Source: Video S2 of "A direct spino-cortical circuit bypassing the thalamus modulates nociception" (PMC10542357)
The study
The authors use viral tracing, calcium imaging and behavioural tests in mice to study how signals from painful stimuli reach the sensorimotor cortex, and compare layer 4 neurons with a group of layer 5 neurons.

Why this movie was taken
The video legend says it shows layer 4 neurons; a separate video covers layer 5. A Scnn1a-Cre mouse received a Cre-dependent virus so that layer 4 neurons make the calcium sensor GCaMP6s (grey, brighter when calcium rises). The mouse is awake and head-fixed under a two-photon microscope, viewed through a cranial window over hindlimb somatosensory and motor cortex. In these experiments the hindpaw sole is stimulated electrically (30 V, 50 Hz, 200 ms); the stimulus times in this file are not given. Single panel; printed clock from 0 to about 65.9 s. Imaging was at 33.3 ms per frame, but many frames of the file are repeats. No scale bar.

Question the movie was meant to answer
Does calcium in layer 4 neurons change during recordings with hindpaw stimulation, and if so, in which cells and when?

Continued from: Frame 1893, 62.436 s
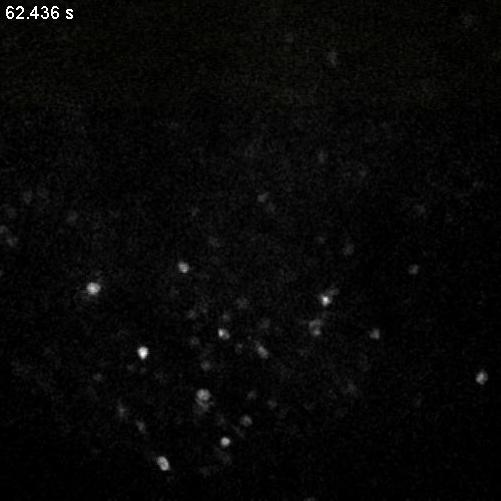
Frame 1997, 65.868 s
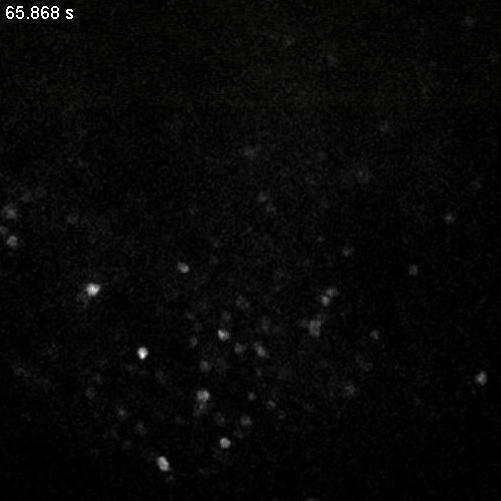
Layer 4 shows no shared volley after the twelfth shock, marked at 62.57 and 62.70 s. A few cells brighten or dim briefly with the marker, and the established bright neurons are little changed at 62.96 s. One small cell in the mid-field chain becomes clearer by 63.6 s and persists, fluctuating, so it is at best a weak, late candidate.

By 64.15 s the bright neuron right of the chain dims and its upper neighbour shows. Smeared outlines implicate tissue movement, but the cell stays dimmer once the picture steadies, so waning firing and calcium clearance probably contribute. A cell on the right emerges by 64.7 s and two left-edge neurons strengthen by 65.3 to 65.9 s, lags that again favour spontaneous, recurrent or behaviour-related firing.

Across the movie, individual layer 4 neurons clearly change calcium, but sparsely and mostly out of step with the shocks. The repeated shock-locked changes go both ways, cancel across the population and mostly reverse within about half a second, which points to movement in depth; sideways motion is negligible. A few neurons, such as the isolated one on the right, keep gains after some shocks but not others, so a small, unreliable responsive subset cannot be excluded.

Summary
Layer 4 neurons in hindlimb sensorimotor cortex classically receive thalamic input and excite one another and the layers above. Firing admits calcium, which brightens GCaMP6s for about a second or longer. Here the population is sparsely active in shifting combinations. The marker, probably flagging each shock, first shows at 0.40 s, recurs about every 5.7 s and appears twelve times. Around each shock some neurons brighten while others dim within 0.13 to 0.26 s, mostly reversing within about half a second; after the first shock the disturbance lasts two to three seconds. The same cells tend to change in the same direction, by amounts that follow their own brightness, while sideways motion stays near a tenth of a cell's width: a repeated shift in depth fits best. Between shocks, single neurons rise at staggered times, for example at 13.7, 32.2 to 32.5, 38.1 and 59 to 60 s. Many then stay bright for seconds and fade with time constants of roughly 3 to 14 s, longer than one brief GCaMP6s transient. The neuropil stays dim.

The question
The movie answers it partly. Layer 4 calcium almost certainly changes during the recording, in scattered single neurons, and mostly seconds after a shock rather than locked to it. The clearest evidence lies in the steadier stretches: 12.4 to 17.3 s, 18.2 to 22.8 s, 31.5 to 34.2 s, and 35.5 to 39.9 s. No shared volley follows any shock: averaged over about 118 cell-like sites, gains and losses cancel. Whether a small subset responds remains open. The brief repeated gains, as at 23.1 to 23.2, 28.8 to 28.9, 34.45 and 40.13 s, have suitable latency but are mirrored by dips too fast for calcium clearance. Better candidates outlast the movement: a small mid-field neuron after 6.1, 11.7 and 17.4 s; the isolated right-hand neuron after 17.4, 34.3 and 45.7 s; and a mid-field neuron rising from 57.5 s. None keeps its gain after every shock. In the study's layer 5 film, by contrast, one neuron brightens after each of twelve markers and decays over about a second, although focus could contribute there too. One animal per film cannot show that layer 4 is unresponsive.

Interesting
First, several neurons stay bright for many seconds and later dim. The lowermost bright neuron is strong at 17.3 s, weak at 51.2 s and fairly bright again at 65.9 s. This reversal argues against fixed high expression and suggests repeated firing tied to brain or body state, with moderate confidence. Simultaneous recording with pupil, whisker and electrophysiological measures would test it.

Second, the shock-time pattern also appears near 48.3 to 48.6 s, when no shock is expected. A flinch, postural change or directly evoked twitch could move the brain in depth; axial shifts of several micrometres are known in awake mice and survive sideways correction (PMC7318612). I am fairly sure of the movement, not its cause. Limb video, muscle recording, a calcium-independent fluorophore and volumetric imaging would separate movement from firing.

Third, two lower neighbours become active together around 32 to 34 s, yet at 51.2 s only the upper is bright. They may sometimes share input without being tightly coupled. Confidence is low from so few episodes; longer recordings with correlation analysis, then single-cell photostimulation, would test it.

